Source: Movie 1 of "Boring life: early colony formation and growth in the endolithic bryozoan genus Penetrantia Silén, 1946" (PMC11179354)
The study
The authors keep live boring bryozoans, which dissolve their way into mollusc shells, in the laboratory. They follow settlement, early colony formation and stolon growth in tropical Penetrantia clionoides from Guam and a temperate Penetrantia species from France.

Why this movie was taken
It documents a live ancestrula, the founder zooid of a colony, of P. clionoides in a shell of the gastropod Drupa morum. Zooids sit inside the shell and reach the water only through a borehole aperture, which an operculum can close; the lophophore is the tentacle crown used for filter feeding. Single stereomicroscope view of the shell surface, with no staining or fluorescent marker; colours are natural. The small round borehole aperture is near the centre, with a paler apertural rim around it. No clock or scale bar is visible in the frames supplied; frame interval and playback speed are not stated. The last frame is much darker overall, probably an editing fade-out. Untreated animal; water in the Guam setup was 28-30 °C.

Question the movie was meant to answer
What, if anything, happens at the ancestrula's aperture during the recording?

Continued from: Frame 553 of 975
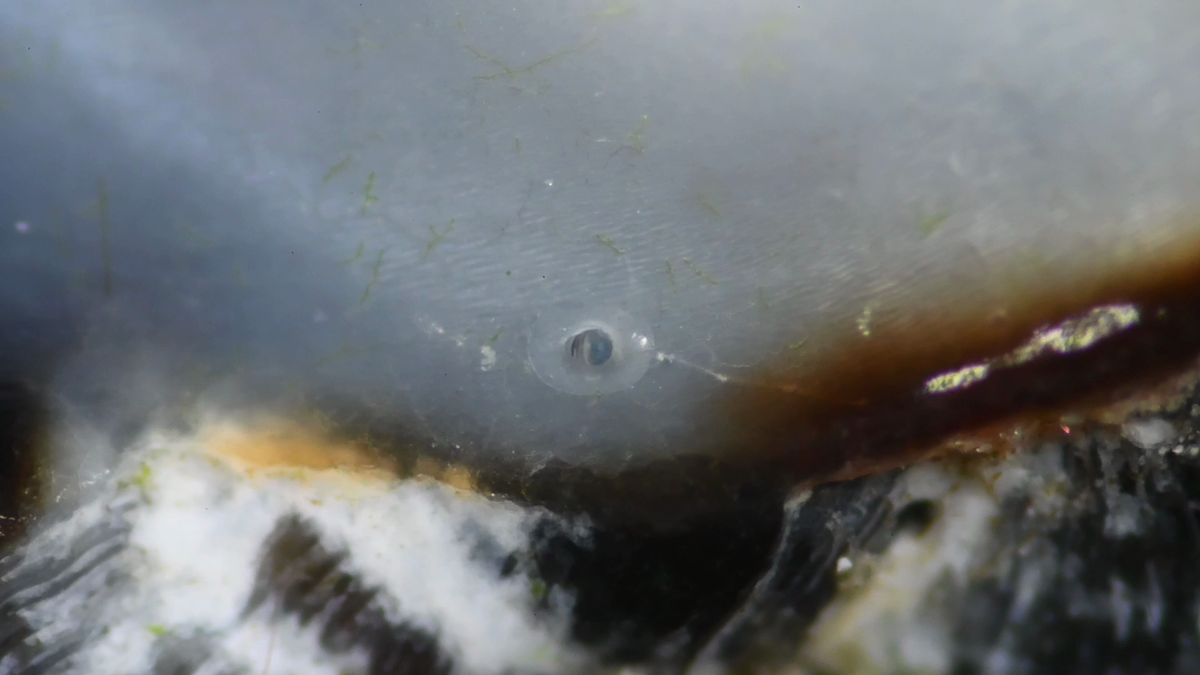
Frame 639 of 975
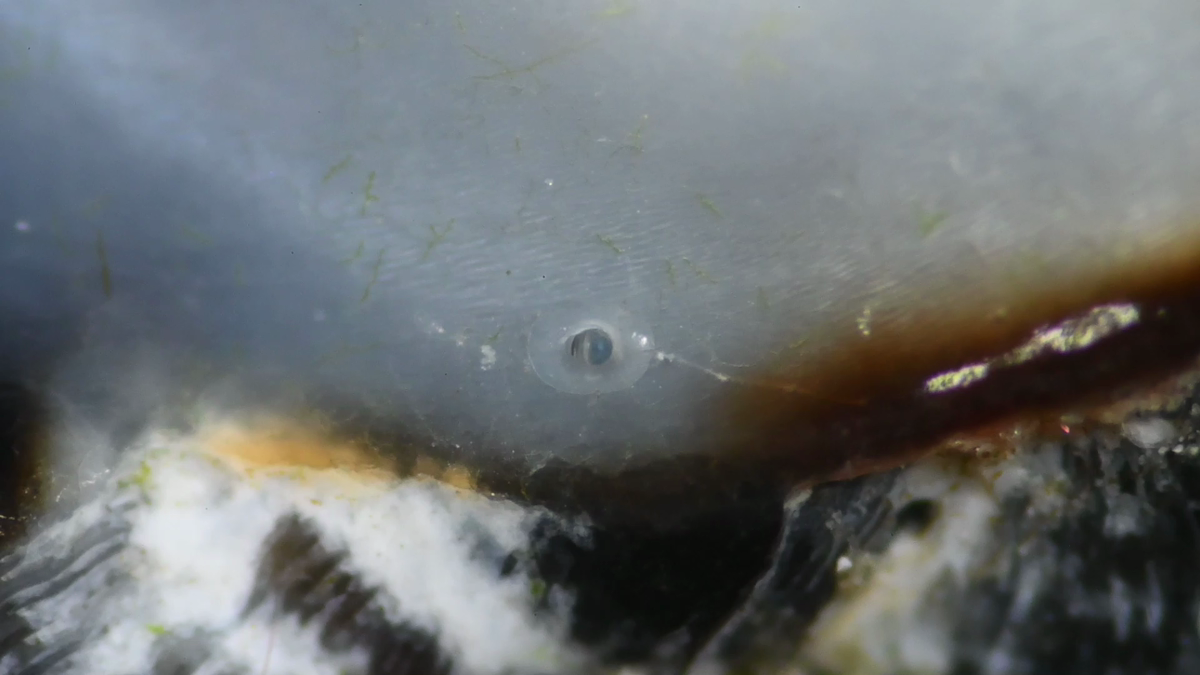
The ancestrula still keeps its doorway in the same withdrawn posture. The pale bar separates the finely lined side from the grey-blue surface throughout, and no tentacles cross the rim, so the zooid is not feeding. The slight differences in contrast inside the aperture are too small to count as the lid tilting or tissue rising, and the lid's shadow is steady, so the operculum is probably still ajar. What keeps it in place cannot be seen.

Far from the aperture, the probable algal or cyanobacterial filament looks somewhat shorter and thicker by the end, reversing its earlier apparent lengthening. That supports pivoting over growth. Whether moving water or the filament's own motility turns it is not clear, and it has not visibly prompted the ancestrula to shift its doorway.

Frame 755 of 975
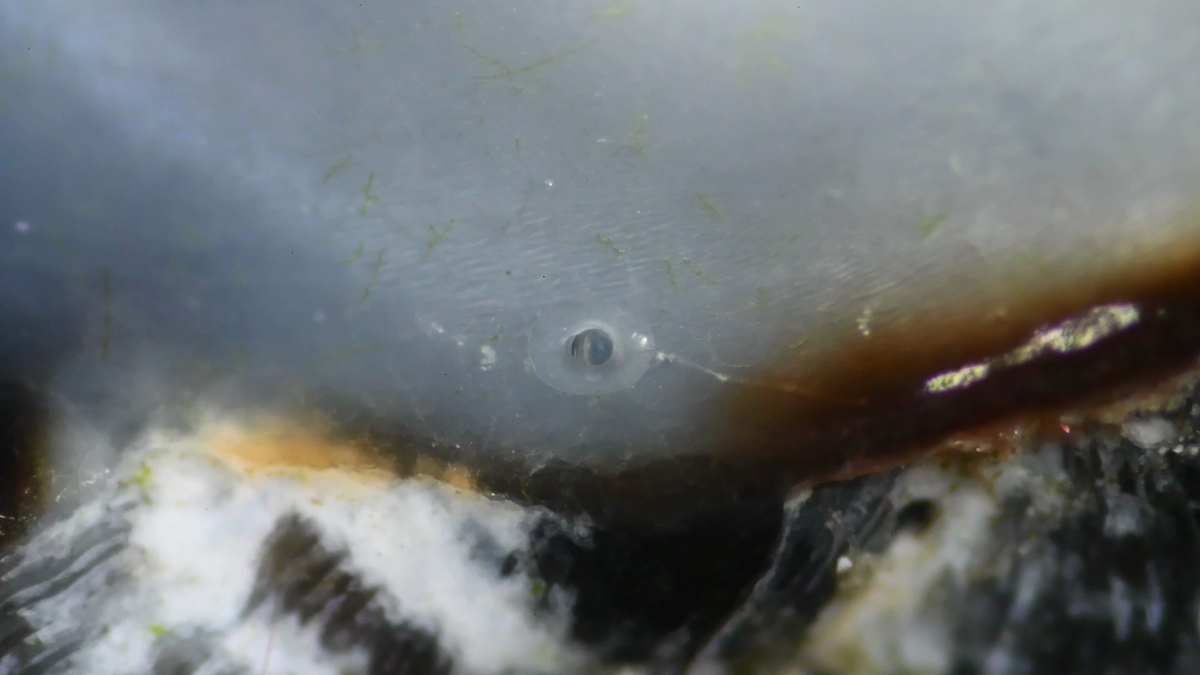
The ancestrula still holds its doorway in the withdrawn posture. The pale bar stays between the finely lined side and the grey-blue surface, and no tentacles cross the rim, so the zooid is not feeding. It has made no second protrusion since the lophophore withdrew, so that excursion now looks like an isolated one rather than part of a regular series of attempts to feed. The lid's shadow shows no sign of it rising or falling, so it is probably still ajar, and the cause of the long hold remains unresolved.

Far from the aperture, the probable algal or cyanobacterial filament shortens and thickens to a stub, then gradually becomes long and thin again, now pointing the other way. That fits a filament pivoting through the viewer's line of sight, not growing. Other green filaments on the shell stay still, and some filamentous cyanobacteria, such as *Oscillatoria*, can wave by themselves, so its motion is weak evidence of flow past the ancestrula.

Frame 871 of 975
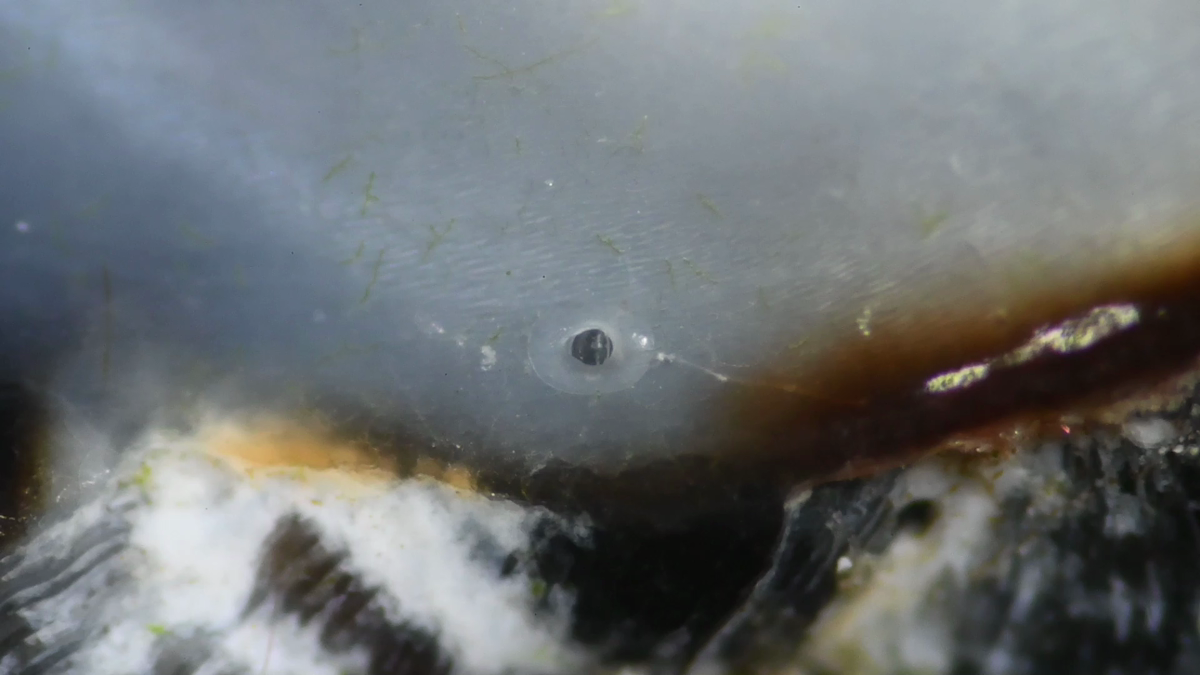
The ancestrula ends its long hold by swinging its operculum toward closure. The doorway is unchanged until frame 825. Then within about four frames the pale bar brightens and jumps about a quarter of the aperture width toward the open side, and the lid's shadow on the shell shrinks by about half. After that the bar, now a bright spindle, creeps on and dulls: the dark surface behind it spreads across the doorway while the open gap ahead narrows to a sliver by the end. The rim stays put, so the lid itself is moving.

The bar is therefore the lid's free edge or the pale tissue along it, the dark lined side is the lid, and the grey-blue surface was the opening it is covering. No long tentacle shadow was present beforehand, so this is not a lophophore being pulled in. The snap probably comes from the opercular closing muscles, which cannot be seen; the slower creep may be sustained muscle tension or soft tissue easing out from under the lid. The zooid is shutting itself in long after its polypide withdrew, and no trigger is visible.

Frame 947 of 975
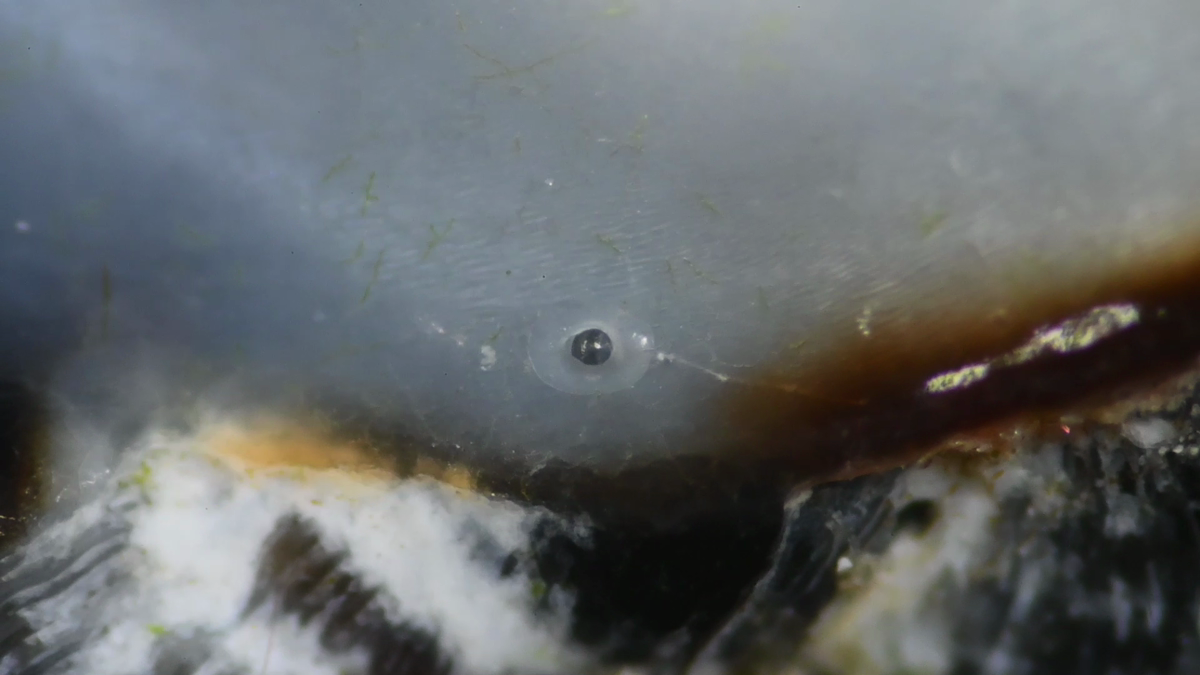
The ancestrula finishes closing its operculum. Over about the first half of the interval the pale edge creeps the last distance to the opposite rim, the sliver of open doorway disappears, and the lid's shadow on the shell fades away. A dark, glossy disc then fills the aperture, with a compact glint near its middle and a broken, curved streak toward the other side, and it changes little afterward.

A surface that spreads rim to rim, loses its shadow and keeps a compact glint is best read as a slightly domed lid lying flat in the doorway. The streak suits this species, whose operculum bears a rough, crescent-shaped area and is partly calcified [PMC11024686]. The slow settling after the abrupt start suggests steady tension from closing muscles, or soft tissue yielding as the lid seats, though neither is visible. No tentacles cross the rim, and the polypide is now probably sealed in, so the ancestrula is not feeding.

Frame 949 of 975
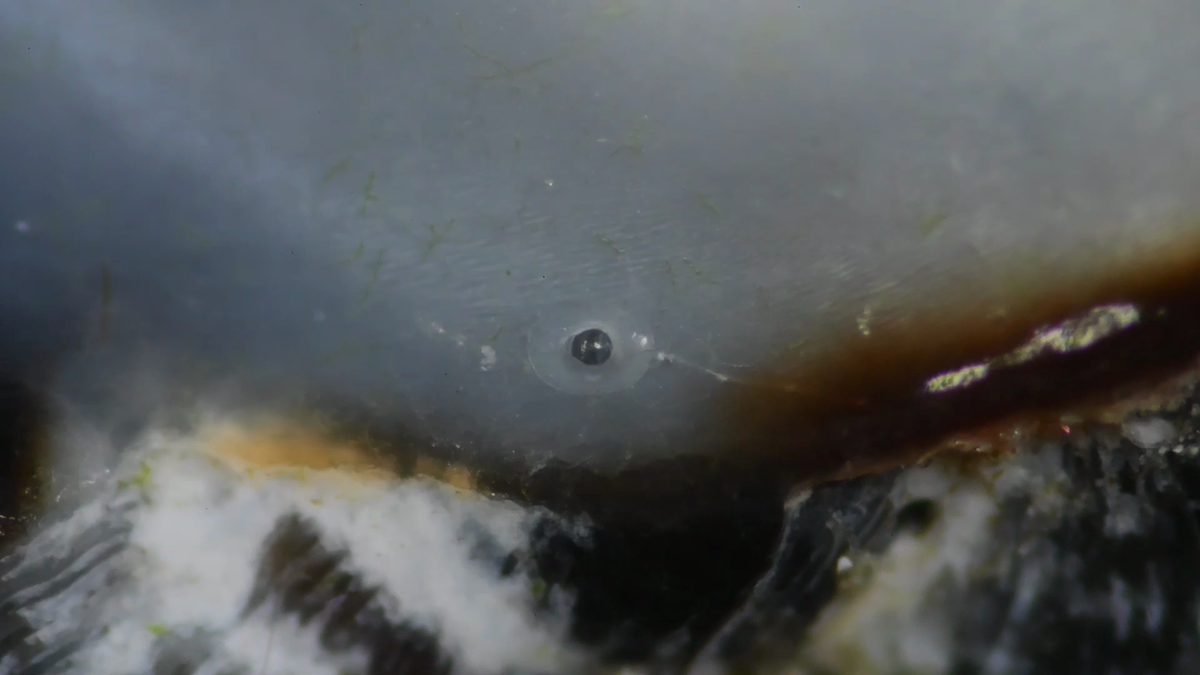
The ancestrula keeps its operculum closed over these two frames. The dark disc still fills the aperture inside an unmoved rim, and no tentacles cross it, so the polypide remains withdrawn and is not feeding. The whole scene dims slightly and evenly, probably as the editing fade begins, so the darker aperture is not evidence of further closing.

The broken, curved streak beside the compact glint keeps its place on the disc. It probably marks the rough crescent on the lid's outer face, where light scatters instead of reflecting from one point. Wet folds of vestibular wall could also shine, but they would not explain how the disc came to spread across the doorway from one side. The hold is too brief to show whether opercular muscles are actively maintaining the closure.

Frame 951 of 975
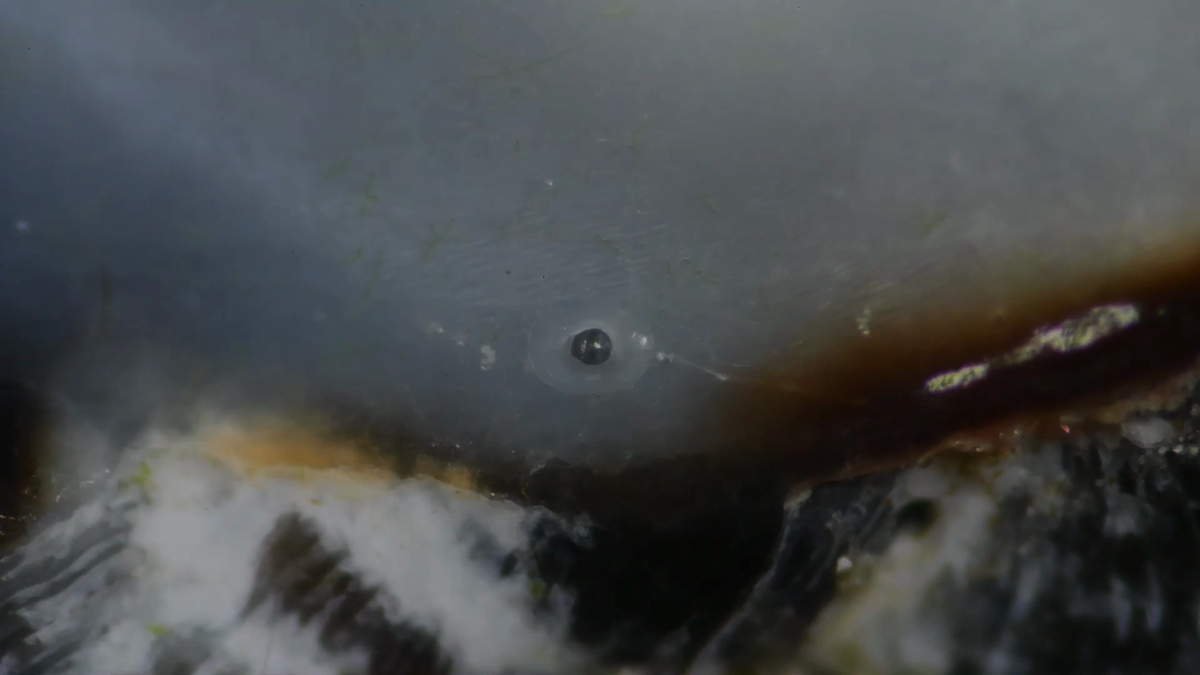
The ancestrula makes no visible move at its doorway over these two frames. The dark disc, its compact glint and the fainter broken streak beside it all keep their places inside the fixed rim, and no tentacles cross it, so the polypide remains withdrawn and is not feeding. The shell and aperture darken together, as expected from the editing fade, so the dimming says nothing about the lid.

Because both reflections hold their shape and position, the closed operculum is not tilting or bulging, and the slow settling after the last movement has finished. The zooid is probably sealed in, although the fit of the lid against the rim is too fine to check here. As the fade deepens, small movements will become harder to detect.

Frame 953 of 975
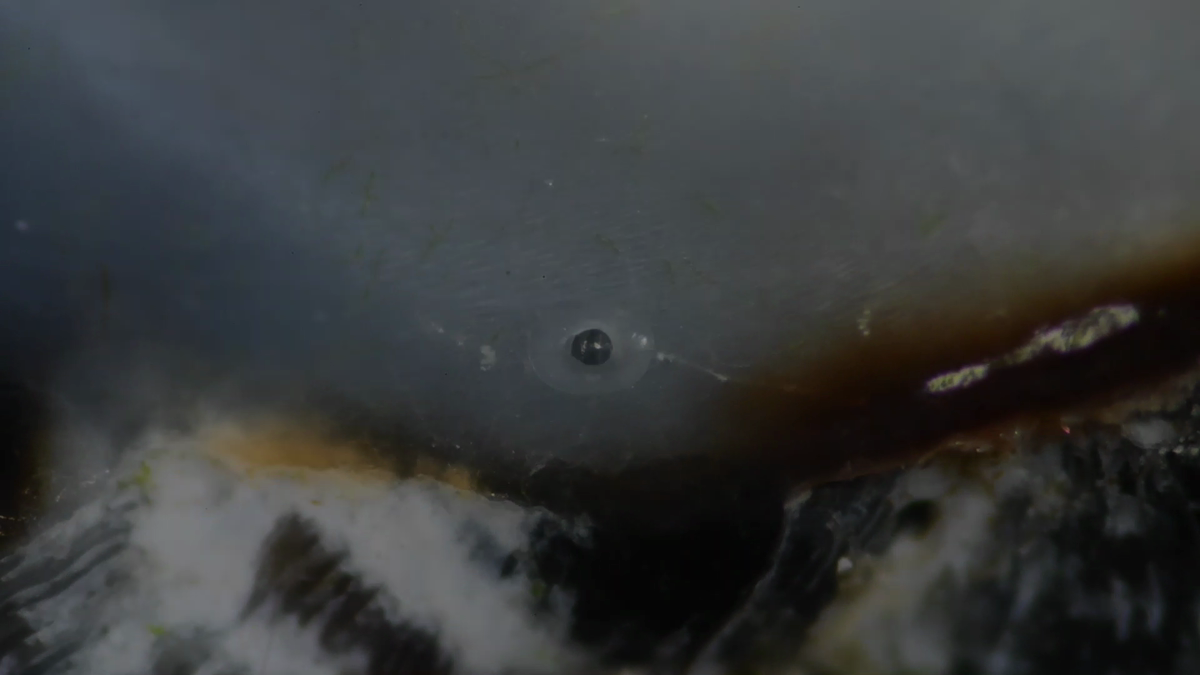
The ancestrula again makes no visible move at its doorway. The compact glint and the fainter streak beside it stay in place on the dark disc, the rim is fixed, and no tentacles cross it, so the polypide remains withdrawn and is not feeding. The streak is harder to see, but the shell dims along with it in the editing fade, so this does not show the lid tightening.

The zooid has therefore not lifted its lid back to the ajar posture it held after the lophophore withdrew. Opercular muscle tone may be holding the lid down, or it may simply rest in its seat; so brief a hold cannot separate the two.

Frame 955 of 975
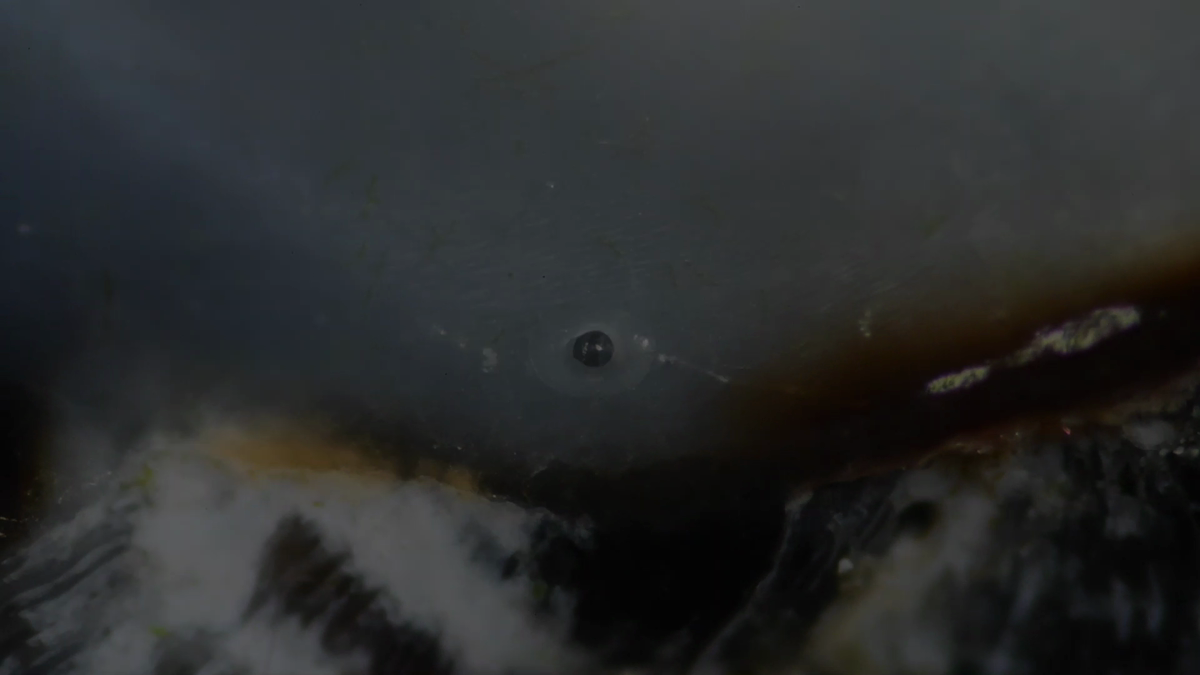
The ancestrula still makes no visible move at its doorway. The compact glint and the broken streak beside it keep their spacing on the dark disc, and no tentacles cross the rim, so the polypide remains withdrawn and is not feeding. The aperture and nearby shell marks shift together very slightly as the editing fade deepens, so neither the shift nor the dimming shows lid movement.

The streak is still distinct despite the darker scene, as expected of a fixed texture on the lid. The operculum is staying at the same angle, so the zooid's last bout has left it in a stable, probably sealed posture. Whether muscles are working to hold it there cannot be seen.

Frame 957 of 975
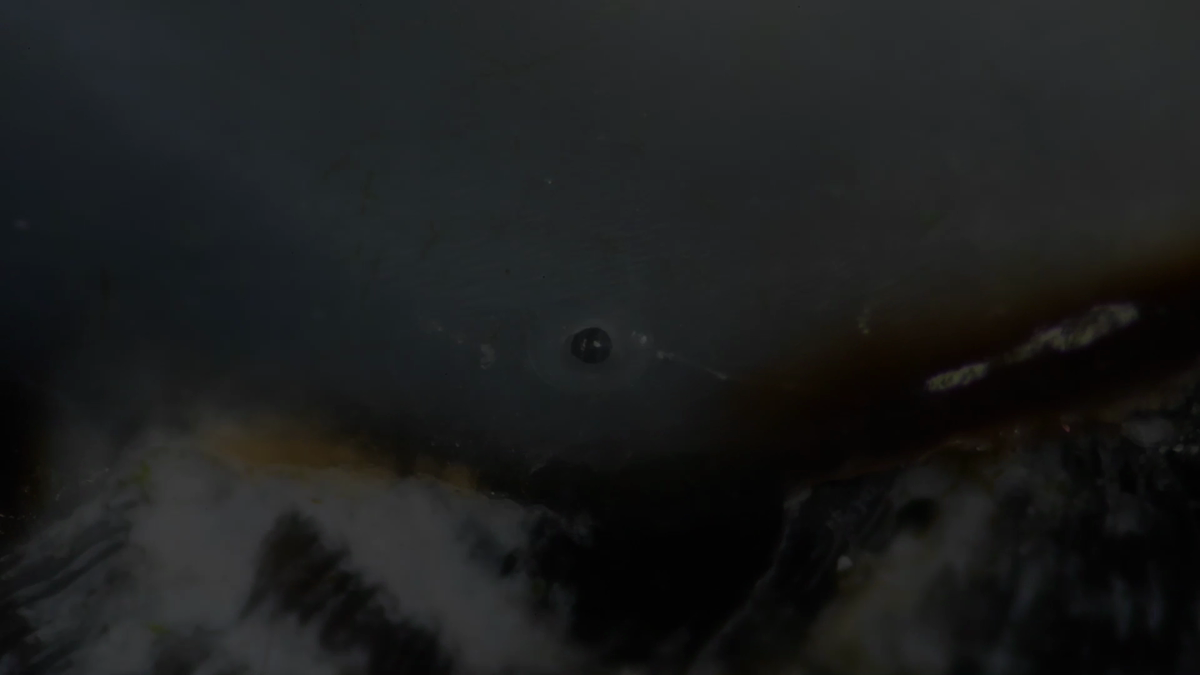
The ancestrula shows no new movement at its doorway, and its polypide stays withdrawn. The compact glint and the fainter streak beside it keep their spacing on the dark disc, and no tentacles cross the rim, so the zooid is not feeding. The aperture and the closest shell marks shift together slightly, so the zooid has not moved its lid within the opening.

The zooid has made no second protrusion or new lid movement since it closed, so opercular muscle tone and coelomic pressure are probably steady, though neither can be seen. The operculum is most likely still shut. The fade now hides fine detail, so a small adjustment of the lid could go unnoticed.

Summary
The *P. clionoides* ancestrula lives in a cavity within the shell and meets the water only through its aperture. In gymnolaemate bryozoans, parietal muscles raise coelomic pressure to protrude the lophophore and paired retractor muscles withdraw it [PMC7317743]; in *Penetrantia*, an operculum can then close the doorway. None of these muscles is visible here.

Times are frame numbers, since the frame interval is unknown. At frame 31 the lid stood partly open, its free edge marked by a pale bar. Near frames 131-147 it opened a little further. From about frame 213 the polypide rose through the doorway as a narrow column, seen end-on as a pale dome, and its shadow on the shell grew to nearly three aperture widths. At frames 265-271 the tentacles began to spread, and by frames 273-275 the lophophore had been withdrawn. The lid then stayed ajar, with no tentacles out, until frame 825. It snapped part of the way shut within about four frames, crept closed by about frame 900, and was still a dark, glossy disc at frame 957 as the picture faded.

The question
The movie answers it. The ancestrula opens its doorway, protrudes its lophophore once, pulls it back, waits with the lid ajar and finally closes the lid. The protrusion is clearest in the shadow, which lengthens at frames 215-265, fans out at 267-271 and is gone by 275, and in the out-of-focus tentacles across the aperture at 267-271. No such shadow was found in the long hold that followed. The final closure is shown by the lid's free edge moving to the opposite rim while the lid's own shadow disappears; the curved streak on the final disc suits the rough crescent known on this species' operculum [PMC11024686]. The movie does not show feeding: the crown was open only briefly and no particles or flow can be followed. The fade hides any later small movement.

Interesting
1. The lophophore took about 50 frames to emerge and no more than about six to vanish, just as its tentacles were spreading. This fits slow hydrostatic protrusion opposed by fast retractors. I am confident of the asymmetry but not of the reason for the early withdrawal, which could be a test of the water or a startle. High-speed side views with known timing, with and without food or a gentle touch, would test it.

2. The zooid withdrew without shutting its lid, kept it ajar for about 550 frames, then closed it with no visible trigger. Retraction and lid closure are therefore separate acts here. A lid left ajar might allow water exchange or quick re-emergence, which is a guess. Dye placed beside the aperture would show exchange, and repeated recordings would show whether an ajar lid predicts another protrusion.

3. A filament far from the aperture pivots from side to side while other filaments stay still. It could be a waving cyanobacterium or a loose alga in flow. I am fairly sure it is not growth. Tracer particles would reveal flow, and higher magnification or sequencing would identify it.

